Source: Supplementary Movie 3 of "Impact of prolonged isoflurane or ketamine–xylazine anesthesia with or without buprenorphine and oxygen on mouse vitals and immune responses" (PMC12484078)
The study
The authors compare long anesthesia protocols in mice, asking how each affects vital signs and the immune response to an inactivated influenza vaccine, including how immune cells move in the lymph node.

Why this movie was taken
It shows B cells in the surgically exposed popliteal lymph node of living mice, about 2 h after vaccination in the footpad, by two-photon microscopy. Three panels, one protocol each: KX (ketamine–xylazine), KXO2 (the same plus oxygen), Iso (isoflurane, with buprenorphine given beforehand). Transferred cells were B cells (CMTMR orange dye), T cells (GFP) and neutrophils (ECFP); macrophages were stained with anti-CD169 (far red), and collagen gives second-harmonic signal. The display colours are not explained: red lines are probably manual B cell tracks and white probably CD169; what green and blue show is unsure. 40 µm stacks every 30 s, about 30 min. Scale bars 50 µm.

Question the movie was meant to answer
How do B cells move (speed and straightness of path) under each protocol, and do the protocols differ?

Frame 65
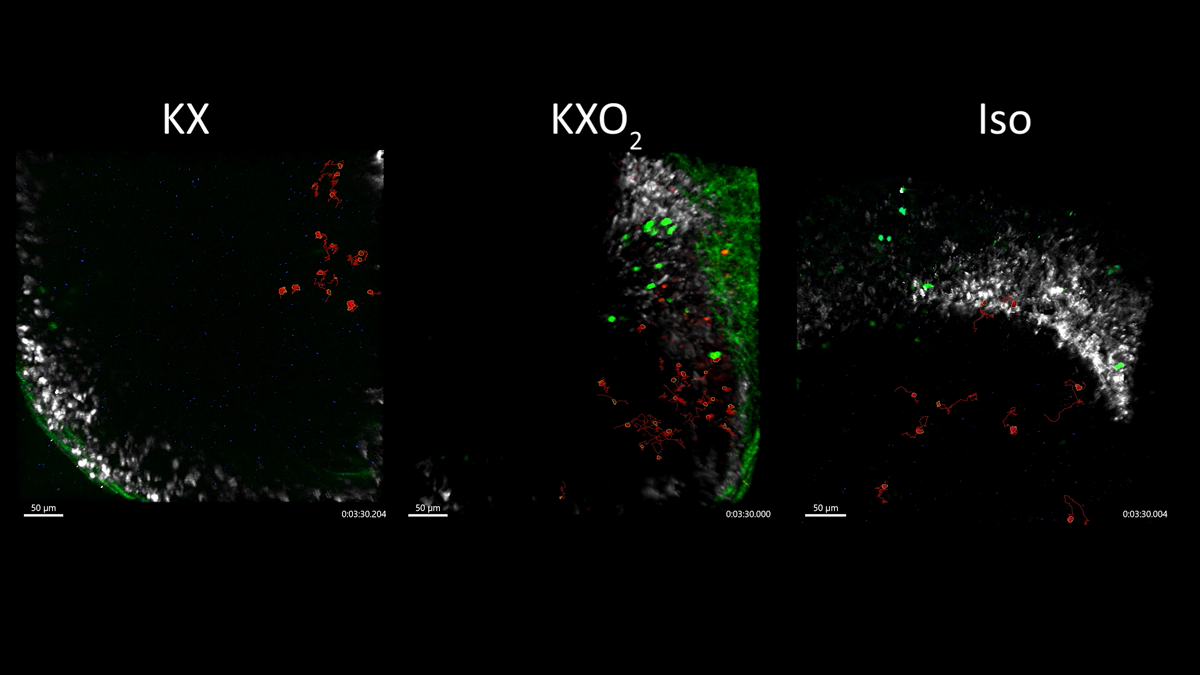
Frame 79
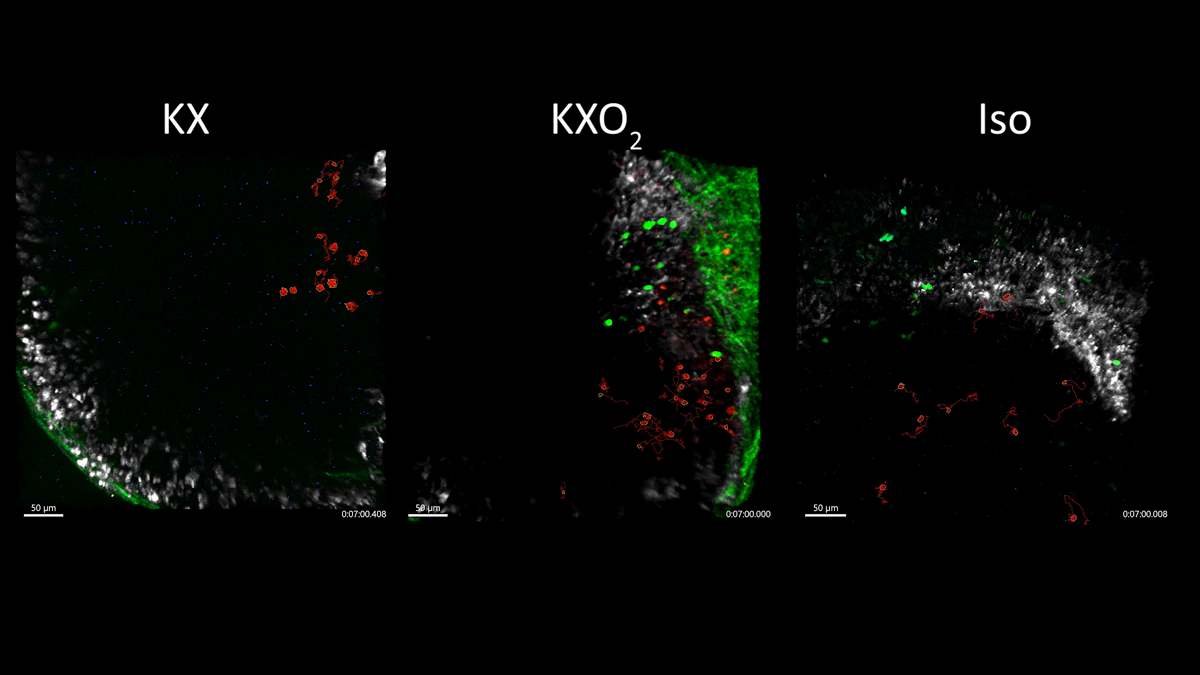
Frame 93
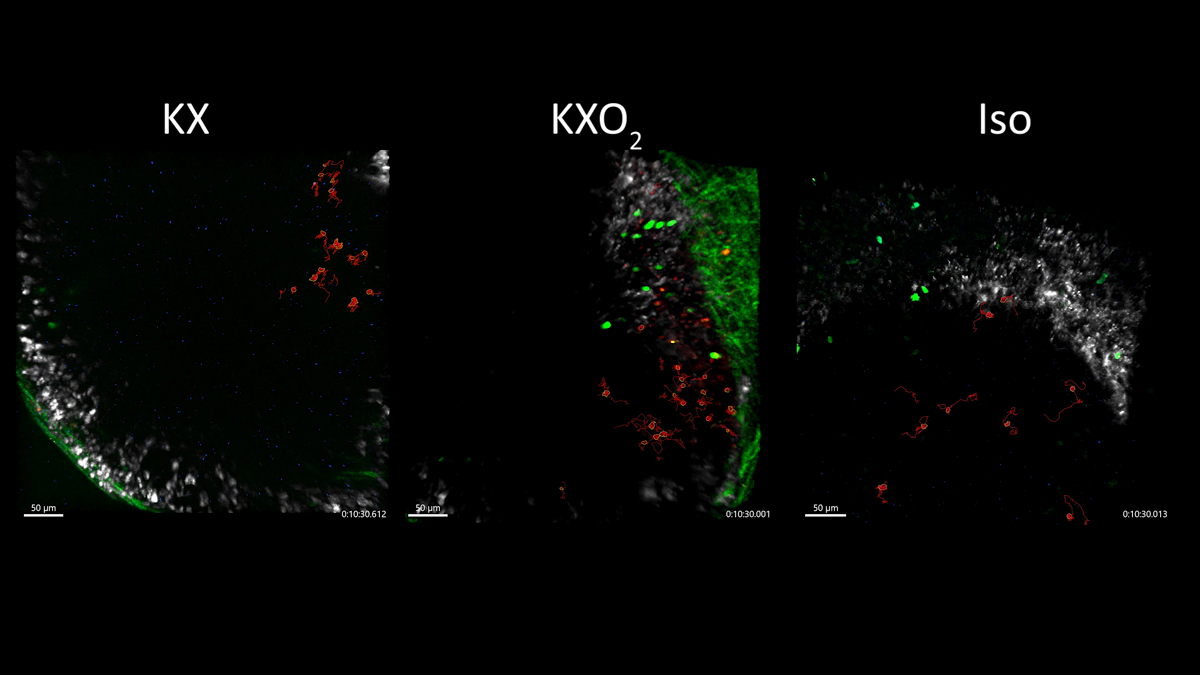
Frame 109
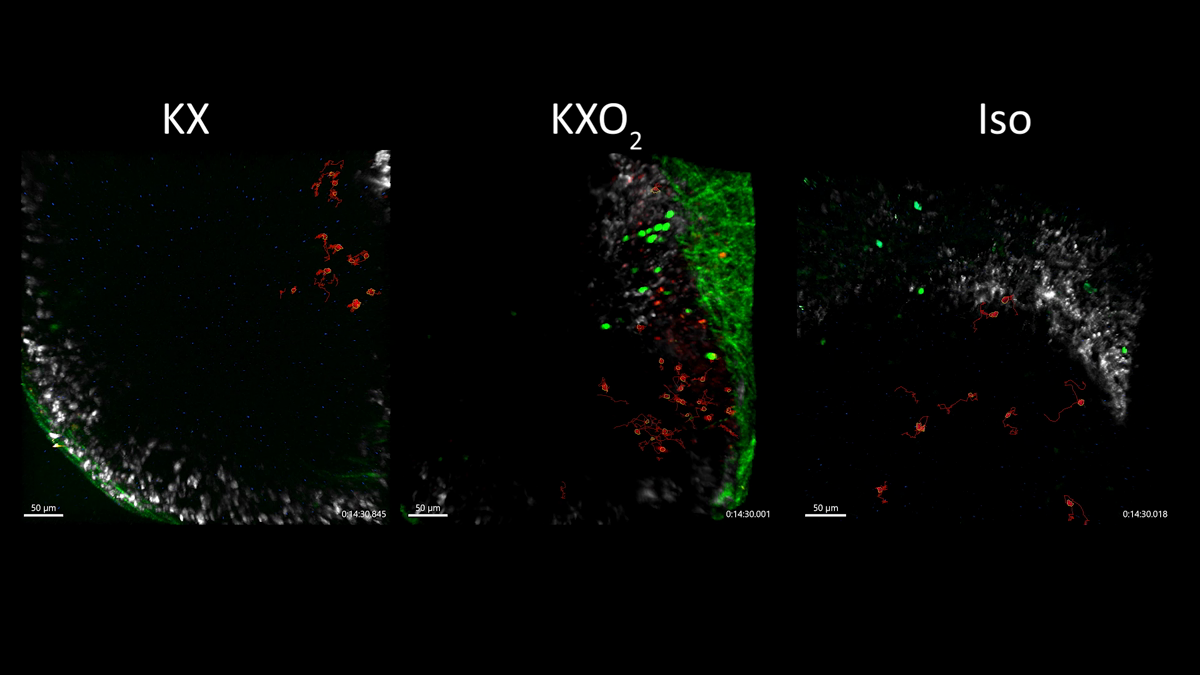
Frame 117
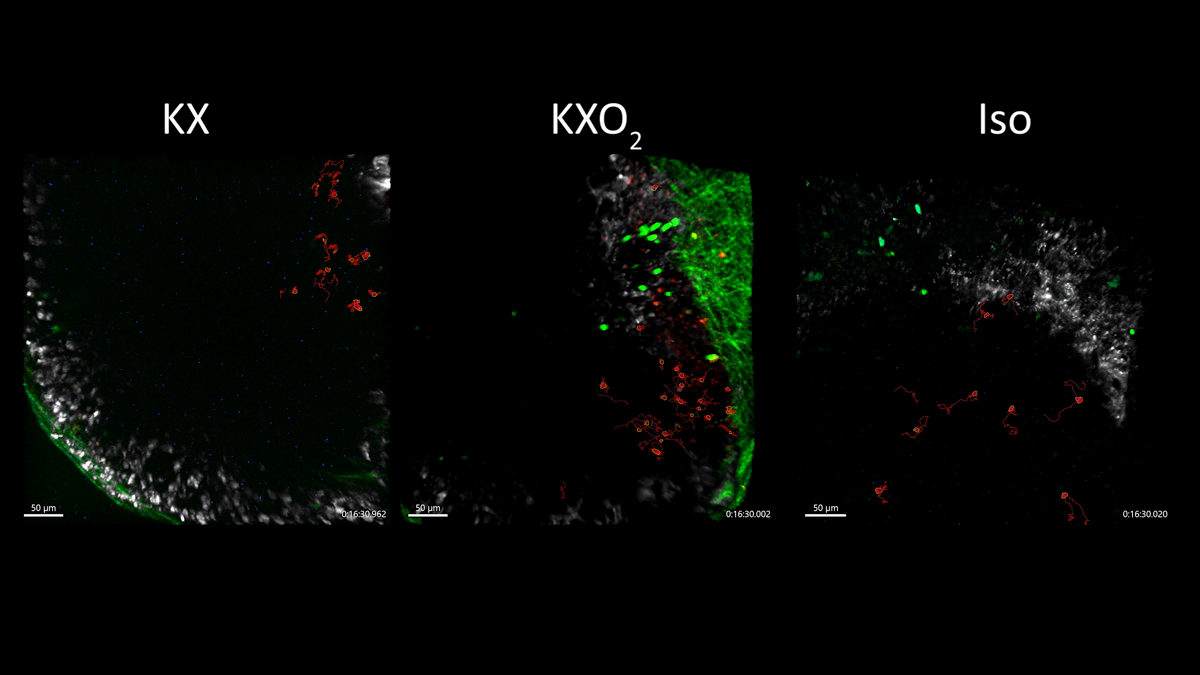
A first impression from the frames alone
A chain of labelled cells keeps its place and axis for about 25 min while individual cells leave and join. Seen: about four cells form a row by 3.5-7 min, one leaves at about 8.5-9 min, others dock by about 15 min, and the capsule-side cell comes away after about 22.5 min, yet the group holds its site and oblique axis. Isolated labelled neighbours a few cell lengths away hardly move. Inference: the site, not any one cell, seems to be persistent, as expected for a vessel, trabecula, stromal fibre or small focus of attractant or dying macrophage. It does not grow as a neutrophil swarm would.

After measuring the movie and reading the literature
A small, lasting row of lymph node cells
In one vaccinated mouse's lymph node, a few slow fluorescent immune cells stay bunched in a slanted row for about half an hour while at least two others join or leave, which looks like an ordinary small cluster and does not show that the place itself is special.

Immune cells in a draining lymph node often gather beside the macrophages of its outer sinus. The question is whether one slanted row of green cells in the KXO2 panel is such a gathering, a chance overlap, or a site that outlasts its occupants. Two decisive tests, depth and cell identity, cannot be run on this flattened movie.

The row is real but single: one row, in one of three panels. Followed at every 30 s update, it goes from two cells to three or four, then about four to six, and ends as a clump. Its centre stays within about 8 by 9 pixels. One cell leaves at about 9 min, one joins from below, and one comes from above, docks at about 15 min and slides off by 27 min.

Three parts of the first reading weaken. The docking cell and the later capsule-side leaver are most likely one passer-by, and two or three core cells seem to stay, so the site is not shown to outlast its cells. The group grows: green area rises from 135 to 249 pixels, then eases to 214, while two isolated control cells show no rise and two others are uninformative. And its axis turns by about 30 degrees before it collapses, which does not fit a rigid vessel or fibre.

Several measurements count against any special site. Macrophage brightness there falls about sevenfold and the capsule edge moves inward by at least 35 pixels, so the view probably shifts in depth. Both isolated neighbours checked are just as slow, with 8 and 17 µm net movement. Against slow random walkers, the persistent crowding gives p from 0.010 to 0.063 depending on setting, for a site chosen after viewing; a looser detector saw no excess at five of five times. Overlap by chance is therefore not excluded.

Cell type is open. Fig. 5a colours T cells green, but this panel shows no blue and draws the capsule in the same green. No clean repeat exists in the two other movies, which are denser and carry tracks.

The source paper reports pooled speed and straightness and no such row. The same group has described neutrophil clusters beside subcapsular macrophages about 2 h after this vaccine, with cells switching clusters. Only the small linear arrangement is left as new, and it was seen once.

I judge it a small ordinary aggregate (about 55%), with chance overlap next (30%). What holds the cells is untested. Depth views and separated GFP and ECFP channels would decide.

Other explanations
1. Slow cells crowded by chance or overlapping only in the 40 µm projection, about 30%. For: looser detector p 0.10-0.72; persistence-aware p 0.063 in the slowest setting; neighbours as slow; view shifts. Against: most persistence-aware settings p 0.010-0.033; the newcomer docks and cells press into a clump. Not excluded.
2. A fixed linear structure (vessel, sinus, trabecula, fibre) that makes the site persist, about 8%. For: slanted row toward the capsule for 15-20 min. Against: axis changes, collapse into a clump, 0.08 overlap at 20 min, no fibre seen beneath, core cells apparently staying. Vessels unlabelled.
3. Neutrophil swarm with feed-forward recruitment round a dying macrophage, about 5%. For: place, time, some growth. Against: only about two to six cells, no wave of directed arrivals, identity unproven. CD169 loss here is field-wide in the band and cannot be read as macrophage death.
4. Pure display or splice artefact, about 2%: cells move smoothly between 30 s updates; even frames are only repeats.

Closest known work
Nearest, PMC6881817 (opened, passages): same group, same inactivated vaccine and node; neutrophils cluster by subcapsular sinus macrophages at about 2 h, swarms grow sigmoidally, cells switch clusters. Same: place, time, joining and leaving. Differs: identified neutrophils, large multiple swarms, macrophage contact shown. Left as new: only the small linear arrangement, seen once, of unidentified cells.
PMC8231499 (opened, passages): neutrophils given by afferent lymph occasionally cluster in the sinus. Differs in route and stimulus.
PMC7048855 (abstract only): activated T cells arrest passively in the subcapsular sinus; relevant if these are T cells, though these came by blood.
PMC6440485 (abstract only): T cells arrest or cluster in skin afferent lymphatics; different organ.

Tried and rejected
Identity by blue-to-green ratio: no blue in this panel, cannot separate GFP from ECFP. Automatic linking: also tracks capsule texture and swaps touching cells, so only isolated cells and the passer-by were used. Site persistence across movies: confounded by dense cells and drawn tracks. Chance test with dim spots: no excess; bright cells: marginal; persistence-aware: p 0.010 to 0.063. Orange cell as drift beacon: early values contaminated by other red spots. Depth control by isolated cells: two stable, two unreliable.

